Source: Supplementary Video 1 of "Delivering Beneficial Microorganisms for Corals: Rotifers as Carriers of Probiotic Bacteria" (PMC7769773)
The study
The authors test whether the rotifer Brachionus plicatilis could be used to deliver a consortium of seven beneficial bacterial strains (five Pseudoalteromonas, one Cobetia marina, one Halomonas taeanensis) to the coral Pocillopora damicornis.

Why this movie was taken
It is the live view of a rotifer with the bacteria. Rotifers were starved for 7 days in filtered seawater to limit autofluorescence from food. Bacteria were stained with a LIVE/DEAD kit (viable cells green, dead cells red), washed, and added to the rotifers; the rotifers themselves were not directly stained. A drop was mounted on a slide around 10 min after mixing. Zeiss Axio Imager D2, single panel: the first frame looks like transmitted light (probably DIC), the last is green fluorescence (GFP filter, excitation 450–490 nm, emission above 515 nm). When the view switches, the frame interval and the total real time are not stated. Scale bar 50 µm.

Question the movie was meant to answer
Where is the stained bacterial signal relative to the rotifer, and does its distribution change during filming?

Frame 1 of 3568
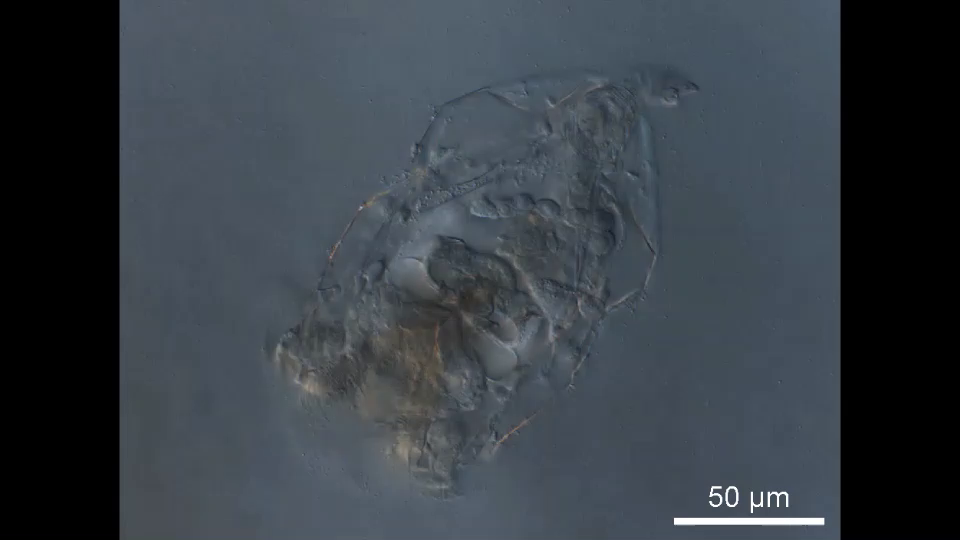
The animal is a single *Brachionus plicatilis*, a filter-feeding rotifer about 160 µm long by the scale bar, being tested as a carrier of bacteria to corals. In rotifers generally, cilia of the corona drive water and particles toward the mouth. The muscular mastax then works hard jaws, the trophi, on the food and passes it to a ciliated stomach and intestine. A stiff but transparent lorica encloses the fluid-filled body cavity.

Here the lorica forms the thin, angular outline. The lobed, blurred end bearing fine hair-like fringes is probably the corona, and the small projection at the opposite end probably the foot. Behind the corona, the dense centre flanked by smooth, rounded bodies is most likely the mastax region; granular tissue farther back probably includes gut and glands. The animal seems intact, with its corona at least partly extended, but one frame cannot show whether its cilia are beating or its jaws working. The large clear spaces would fit a gut emptied by seven days of starvation, though they may simply be body cavity.

Transmitted light does not reveal the stain, so the bacteria cannot be located yet. Fluorescence will test whether their signal lies in the water, on the lorica or corona, or along the feeding tract; signal overlapping the body would not by itself prove ingestion.

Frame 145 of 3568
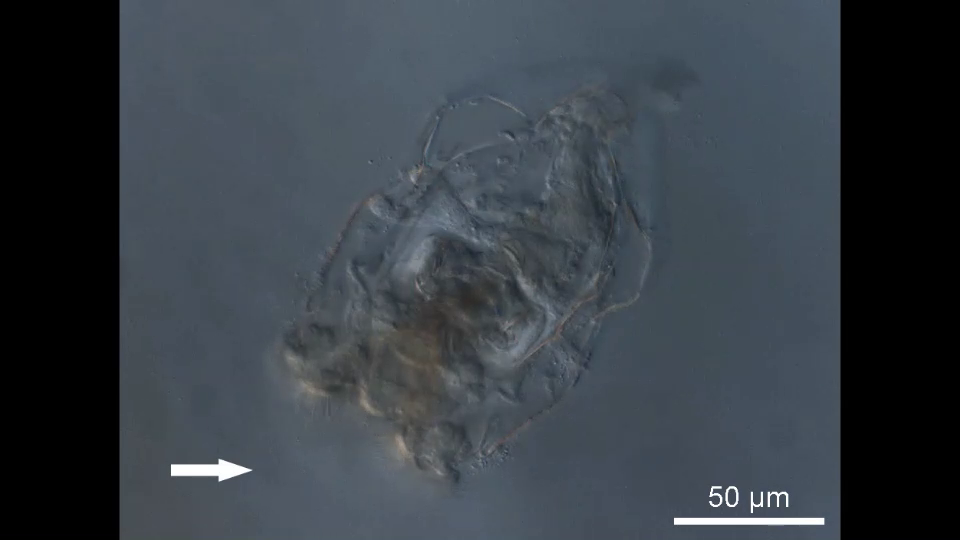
The rotifer is alive and its coronal cilia are beating, while its jaws appear still. In the opening frames the lorica and the smooth bodies beside the presumed mastax hold their place and focus, yet the hair-like fringes on both coronal lobes change shape from moment to moment. The same restlessness extends into tissue between the lobes and the mastax, probably the ciliated buccal field that leads to the mouth. The presumed mastax changes no more than empty water does, so chewing is not detected here.

The authors' arrow then appears in the water just off the corona, where such beating would drive the feeding current. No particle can be followed into the mouth, so capture is not shown.

The later remodelling of the body is a change in focal plane: the foot blurs in place and new lorica edges sharpen while the animal hardly shifts. The smooth bodies lose their outlines for the same reason, so this is not contraction. An active corona gives suspended bacteria a route toward the gut, but their location still awaits fluorescence.

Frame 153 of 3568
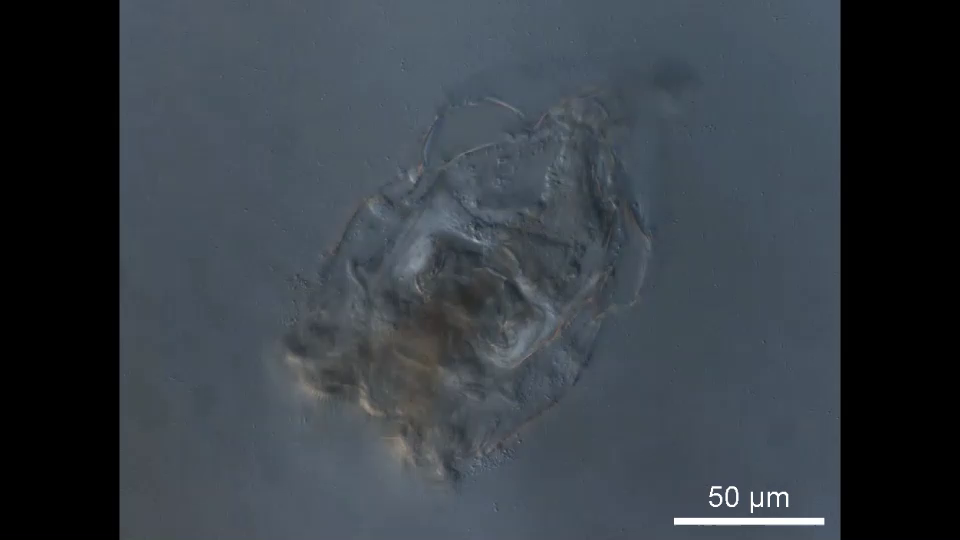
The rotifer is sitting in water that carries many tiny particles, very probably the added bacteria. Specks about 1–2 µm across, the right size for bacterial cells, now show throughout the surrounding water. They appear within a few frames while the lorica stays in place and its inner outlines soften, so the focus has probably reached their plane rather than more bacteria having arrived.

Grainy clusters lie along the lorica on both flanks of the corona and were already faintly present before. They could be bacteria stuck to the cuticle, cells held in slow eddies beside the ciliary current, or debris. Without the stain, this view cannot separate these.

The coronal fringe changes from longer streaks to a short, regular comb, which still fits beating cilia, though refocusing contributes. No speck can be traced to the mouth, so the frames show bacteria-sized particles within reach of the feeding apparatus, not ingestion.

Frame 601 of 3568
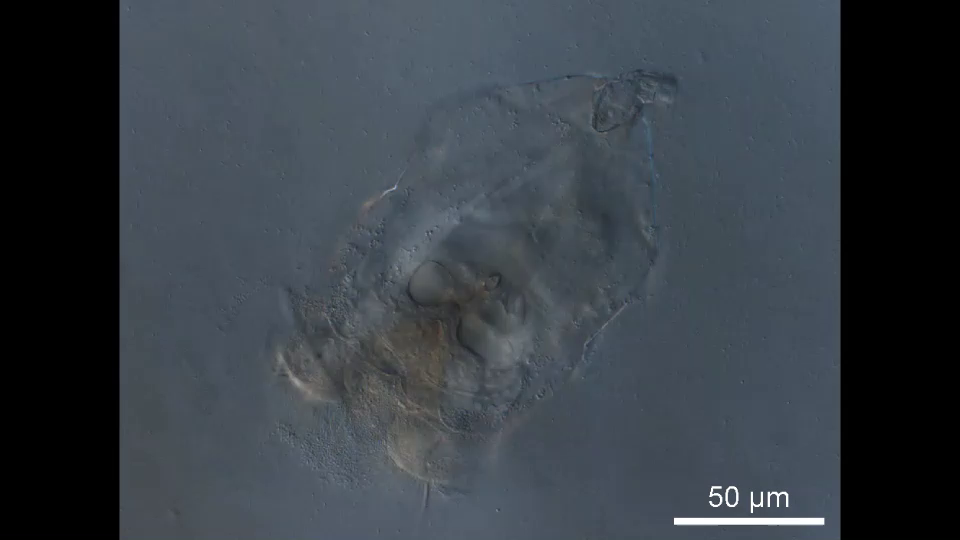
The rotifer keeps beating its coronal cilia without moving from its place, while a dense patch of bacteria-sized particles, about 30 µm across, comes into view just off the coronal lobes. Similar grains now dot the flanks and overlie the body. They appear gradually as the gut outlines and dark midbody tissue fade, so the focus is probably moving from the internal organs toward the lorica's surface or the adjacent glass. That makes new arrival or uptake a poor explanation.

Once this plane is reached, the grains along the flank keep exactly the same arrangement beside the restless coronal fringe. They are therefore attached, or trapped, rather than circulating in the feeding current. The patch could likewise be cells settled on the glass, or a clump held by mucus after the ciliary current concentrated it. Grains over the body may also lie outside it.

Two smooth bodies, one about 14 µm wide, sharpen again with little change in shape, supporting the view that their earlier fading was optical. Their paired position would suit the gastric glands beside the front of the stomach, though this is a guess. At the opposite end, the foot and its opening in the lorica become clearer. Neither jaw movement nor swallowing is visible.

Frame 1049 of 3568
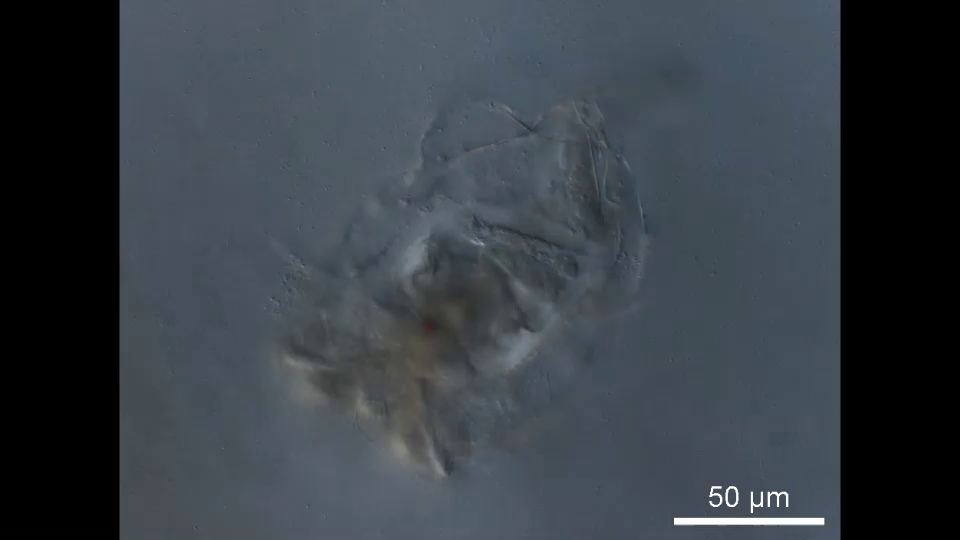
The rotifer stays in place while the focus passes through its body, so this interval maps its layers rather than showing a response. The dense patch of grains off the corona, and most grains over the body, fade as the lorica's edge and internal organs sharpen. They therefore lay near one face of the animal or the adjacent glass, which weakens the case for ingestion; the patch's loss is not evidence that it was eaten or dispersed.

At mid-depth, folded tissue between the smooth bodies is probably mastax or anterior stomach, and a row of rounded bodies farther back may belong to the gut wall or vitellarium. Deeper still, a small red spot appears near the midline behind the corona. It is very probably the pigmented eyespot on the brain, which lies dorsally in *Brachionus*. The pointed projections at the front would then fit dorsal lorica spines, making the grain-rich side probably ventral. A few grains also lie beside the flank at this depth. Swallowing remains unseen.

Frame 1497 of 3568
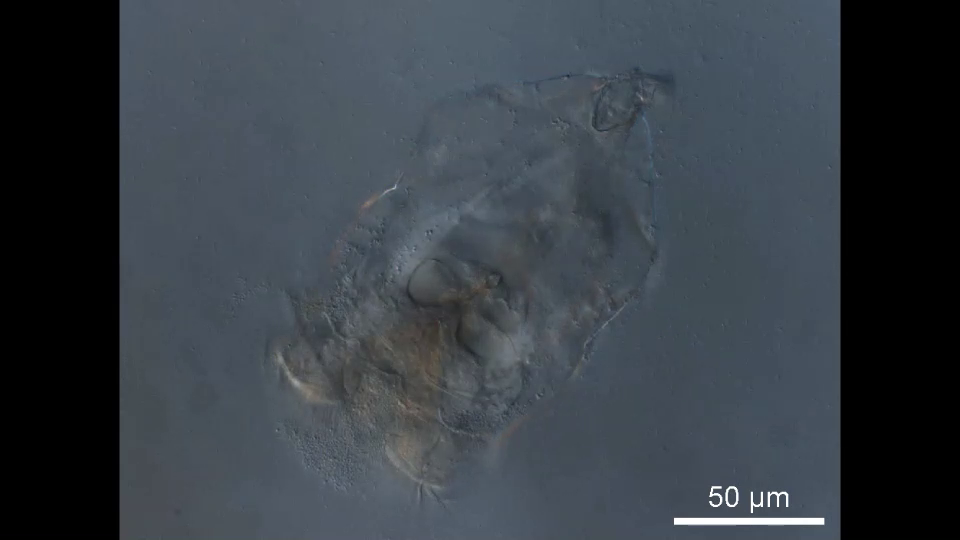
The rotifer stays in place, its coronal cilia still beating, as the focus returns from the eyespot through the gut to the presumed ventral side, so the changes elsewhere in the body reflect depth, not behaviour. The dense patch of bacteria-sized grains reappears just off the corona, about as wide as before. It was therefore neither eaten nor dispersed. A patch that persists beside beating cilia is more likely stuck to the glass or held in mucus than freely suspended in the feeding current.

Grains also return over a coronal lobe and along one flank, away from the plane where the gut is sharpest, which again favours a position on or near the body surface. The oval foot opening sharpens with them, supporting a ventral view.

Between the smooth bodies, small hard-edged, refractile pieces come into focus at mid-depth. They could be trophi, but no chewing or swallowing is resolved. Whether the grains are stained bacteria still awaits fluorescence.

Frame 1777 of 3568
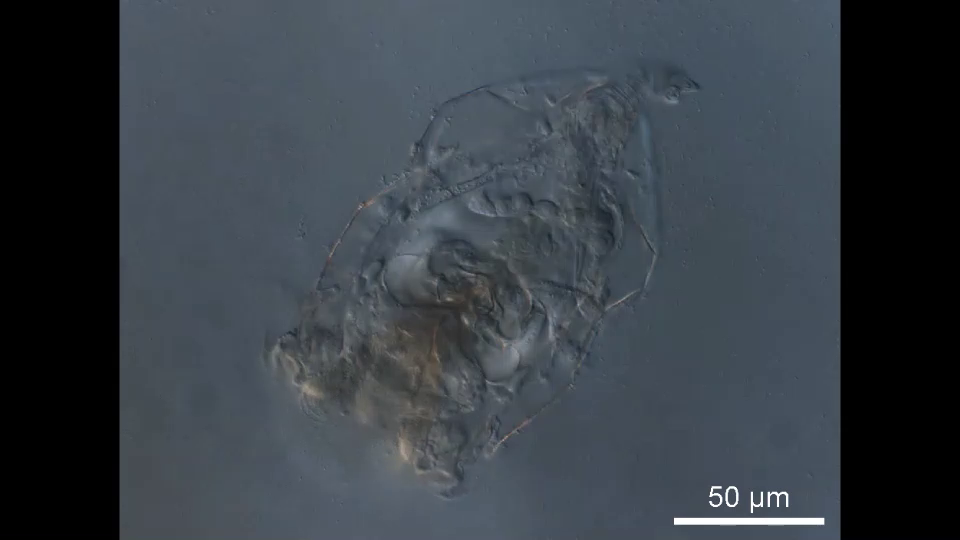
The rotifer goes on beating its coronal cilia as the focus moves first toward the presumed ventral side, then back through its organs, so the rest of its anatomy is revealed rather than changed. On the outward pass, grains cover the coronal lobes and the nearby flank while specks across the surrounding water sharpen with them. The flank grains hold their arrangement beside the moving fringe, as expected for attached or trapped cells. On the return, both the grains and the patch off the corona fade before the organs become clear, again favouring a position outside the body.

A long, curved filament beside one coronal lobe appears only in that outer plane and keeps much the same angle. It may be a stiff cirrus or sensory bristle, though a foreign fibre is possible. It differs from the ciliary fringe, whose streaks change continually while the tissue behind them stays put.

At mid-depth, folded tissue with amber, hard-edged pieces reappears between the smooth bodies, consistent with the mastax and its trophi. No chewing or swallowing is resolved, and no grains can be placed inside the gut.

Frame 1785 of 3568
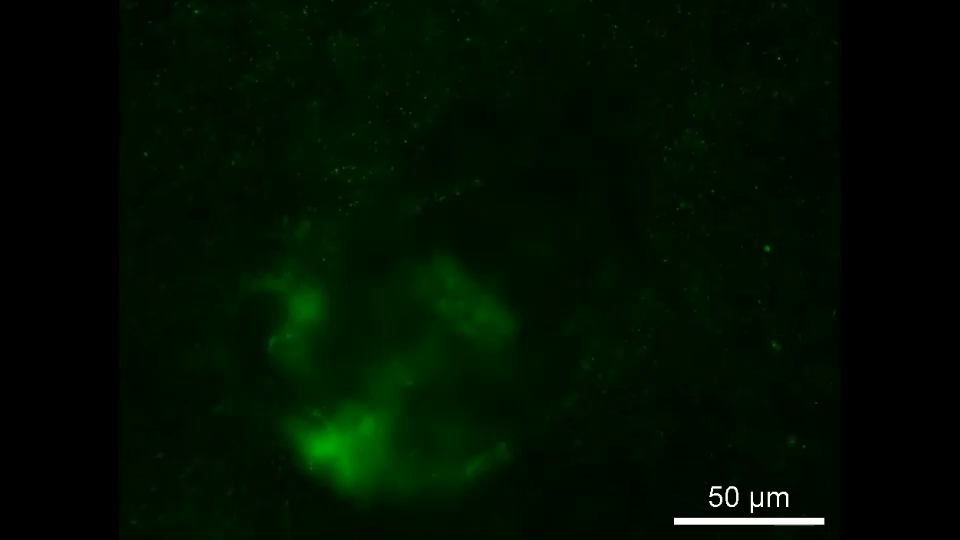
Stained bacteria now show in the water and around the rotifer's feeding end. The switch to fluorescence reveals their stain, so its sudden appearance is not arrival or uptake. Many separate points dot the water, supporting the earlier identification of at least some specks as bacteria. The long-pass filter alone does not establish that every labelled cell is alive.

The brightest signal, about 30 µm across, lies at and just off the corona between its lobes. Weaker patches follow both front flanks, matching clustered grains there. These bacteria are probably held at the surface, in mucus or on nearby glass.

A faint trail runs from the corona toward a band about 35 µm long between the smooth bodies, over the presumed mastax and front of the stomach. This is the first hint of bacteria along the feeding tract, though surface cells, leaked dye or autofluorescence remain possible. The hind body is mostly dark, arguing against uniform tissue staining. Swallowing is still unseen.

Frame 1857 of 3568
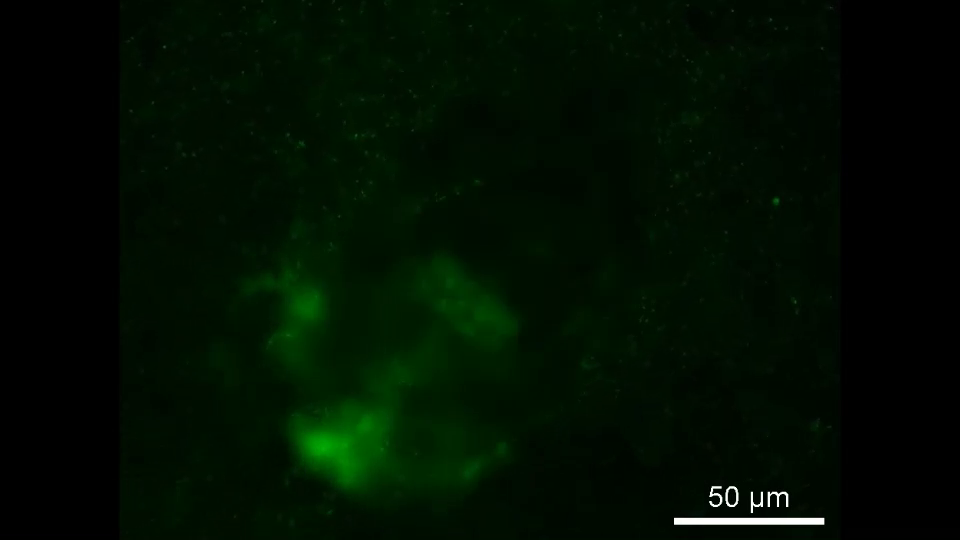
The rotifer's beating cilia are circulating free bacteria around its feeding end, while the signal associated with the animal stays in place. Cells ahead of the corona move toward it at about 0.5 µm per frame. Beyond the tip of one coronal lobe, cells move outward and curl back toward the inflow, forming a vortex beside the lobe. Along both flanks other cells are swept toward the hind end, slowing to about 0.2 µm per frame far from the corona. One bright point beside the hind body travels about 16 µm in this stream, and neighbours travel 9–15 µm the same way.

Flow that is fastest near the corona, and turns back on itself there, is what a ciliary pump produces; uniform flow through the drop, swimming or Brownian jitter would not look like this. Most visible cells pass by, however, and none can be followed into the mouth.

By contrast, the coronal patch, the flank clusters and a short row of points near the body do not join the current. Those bacteria are attached, trapped in mucus or otherwise held. The band over the presumed mastax and stomach also keeps its place, shape and approximate brightness, so it shows no detectable filling or onward passage.

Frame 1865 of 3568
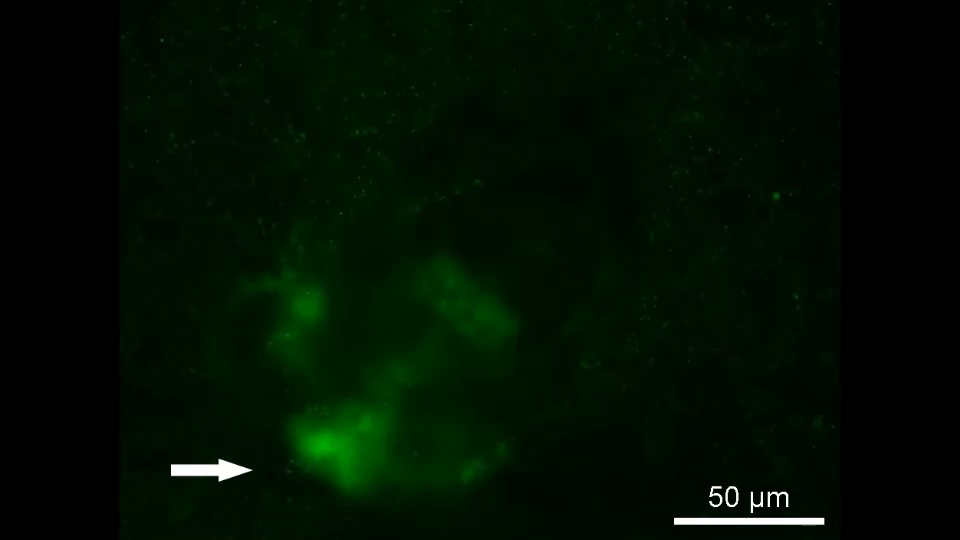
The coronal bacteria remain held while the ciliary current keeps free cells moving past the rotifer. The bright point beside the hind body moves a further 1.7 µm or so, matching its earlier pace per frame, still carried rearward in the outer stream. The coronal patch, flank clusters and band over the presumed mastax and stomach show no clear change in position, shape or brightness, so there is no sign of loading or passage along the gut in this short interval.

The authors' arrow now points to the outer edge of the corona, beside the region where free cells have been drawn in from the water ahead. A few tiny points next to the bright patch change position or brightness from frame to frame. These are probably bacteria stirred by the coronal cilia, although cells crossing the focal plane would look similar. None can be followed inward, so the arrow marks bacteria at the feeding surface rather than proven capture.

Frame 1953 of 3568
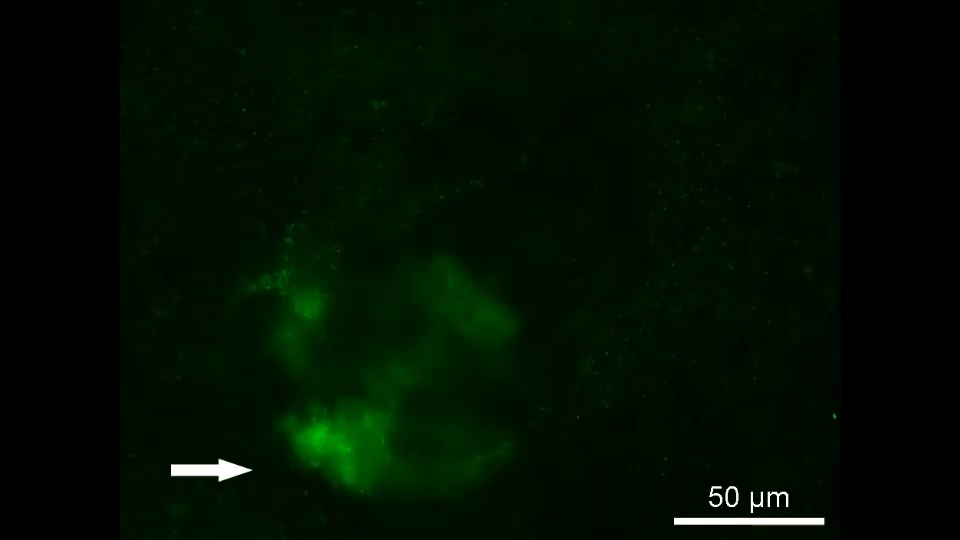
The bacteria at the corona and along the nearby front flank now resolve as clusters of separate cells, so this signal is not simply leaked dye or glowing tissue. It changes little at first, then turns from smooth to granular late in the interval without shifting or spreading. Fainter points in the water and along the flank fade as others sharpen, so the focus has probably moved to a new depth rather than cells having arrived.

The band over the presumed mastax and stomach does the opposite, losing its mottled texture while keeping its place and outline. It therefore lies at a different depth from the coronal and flank clusters. This modestly favours bacteria inside the feeding tract, though cells on the opposite face or gut autofluorescence would also fit.

The feeding current continues meanwhile. Cells ahead of the corona still approach it at roughly 0.5–0.7 µm per frame, and the bright cell beside the hind body is carried at least 12 µm farther from the corona without slowing. No cell can be followed into the mouth.

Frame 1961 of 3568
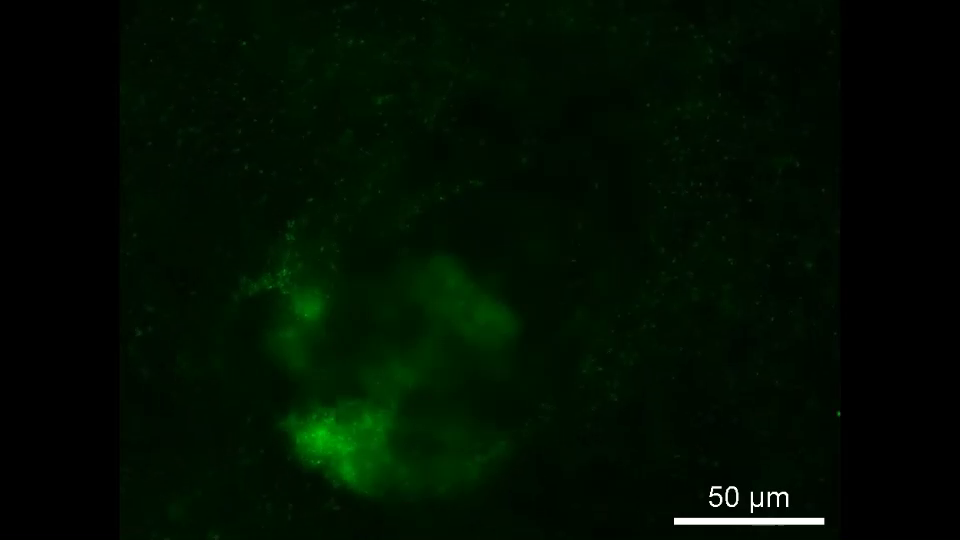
The bacteria at the corona and front flank stay held in place, with no sign of capture or passage inward. More of the coronal patch resolves into separate cells while its outline stays fixed, and the short row of points on the opposite coronal lobe blurs. A small focus change explains both better than arrival or loss, and suggests that the two groups lie at different depths.

The flank cluster keeps its branched arrangement, as expected for cells attached to the lorica or caught in mucus. The band over the presumed mastax and stomach remains smooth and unchanged, so it shows no loading or gut movement. Far from the animal, one bright free cell moves about 1.6 µm outward, close to the earlier drift rate, so the water is probably still flowing past these retained bacteria.

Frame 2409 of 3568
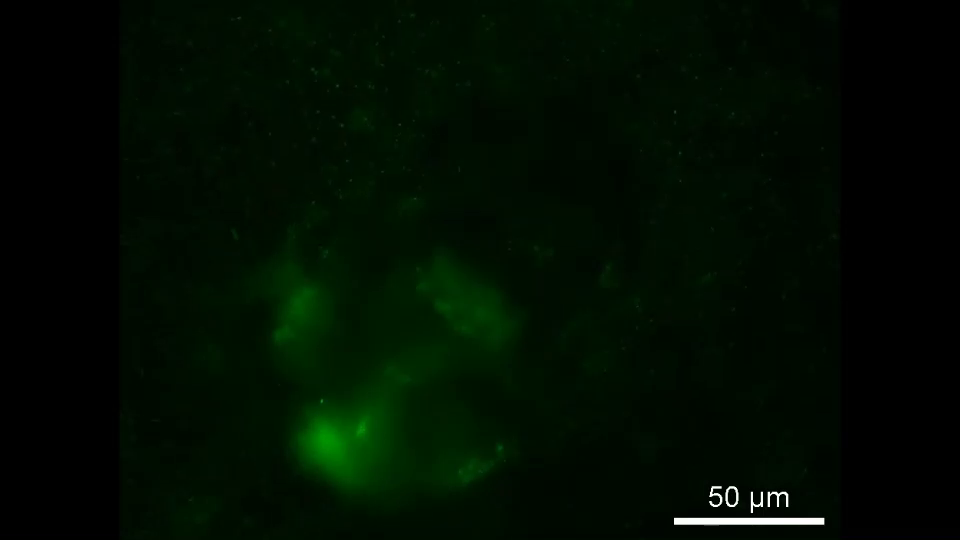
The bacteria around the corona stay held at different depths, with no sign of being carried inward. Early in the interval the coronal patch resolves into a dense crowd of separate cells, and nearby flank cells and single cells scattered across the whole field sharpen with it. In this plane most of the scattered cells stop dead, although cells stream past at other depths. They are probably settled on the glass, so the patch at the same depth is probably stuck to the glass beside the corona, or held in mucus there. It then blurs without shifting, which reflects refocusing rather than ingestion.

As the focus moves away, the ciliary current shows again: cells ahead of the corona approach it at about 0.5 µm per frame, while others leave along both flanks. The band over the presumed mastax and stomach regains a lumpy texture and firmer edges. This strengthens its separation from the patch and favours signal inside the body. Its lumps do not resolve into single cells, however, so packed bacteria, fluorescent gut contents or the stomach wall could all produce it.

In this deeper view, a small bright streak lies where the faint trail leaves the corona, and a cluster marks the opposite coronal lobe. Both hold position through the later frames. The streak could be bacteria caught near the mouth, but it does not advance, so swallowing remains unproven.

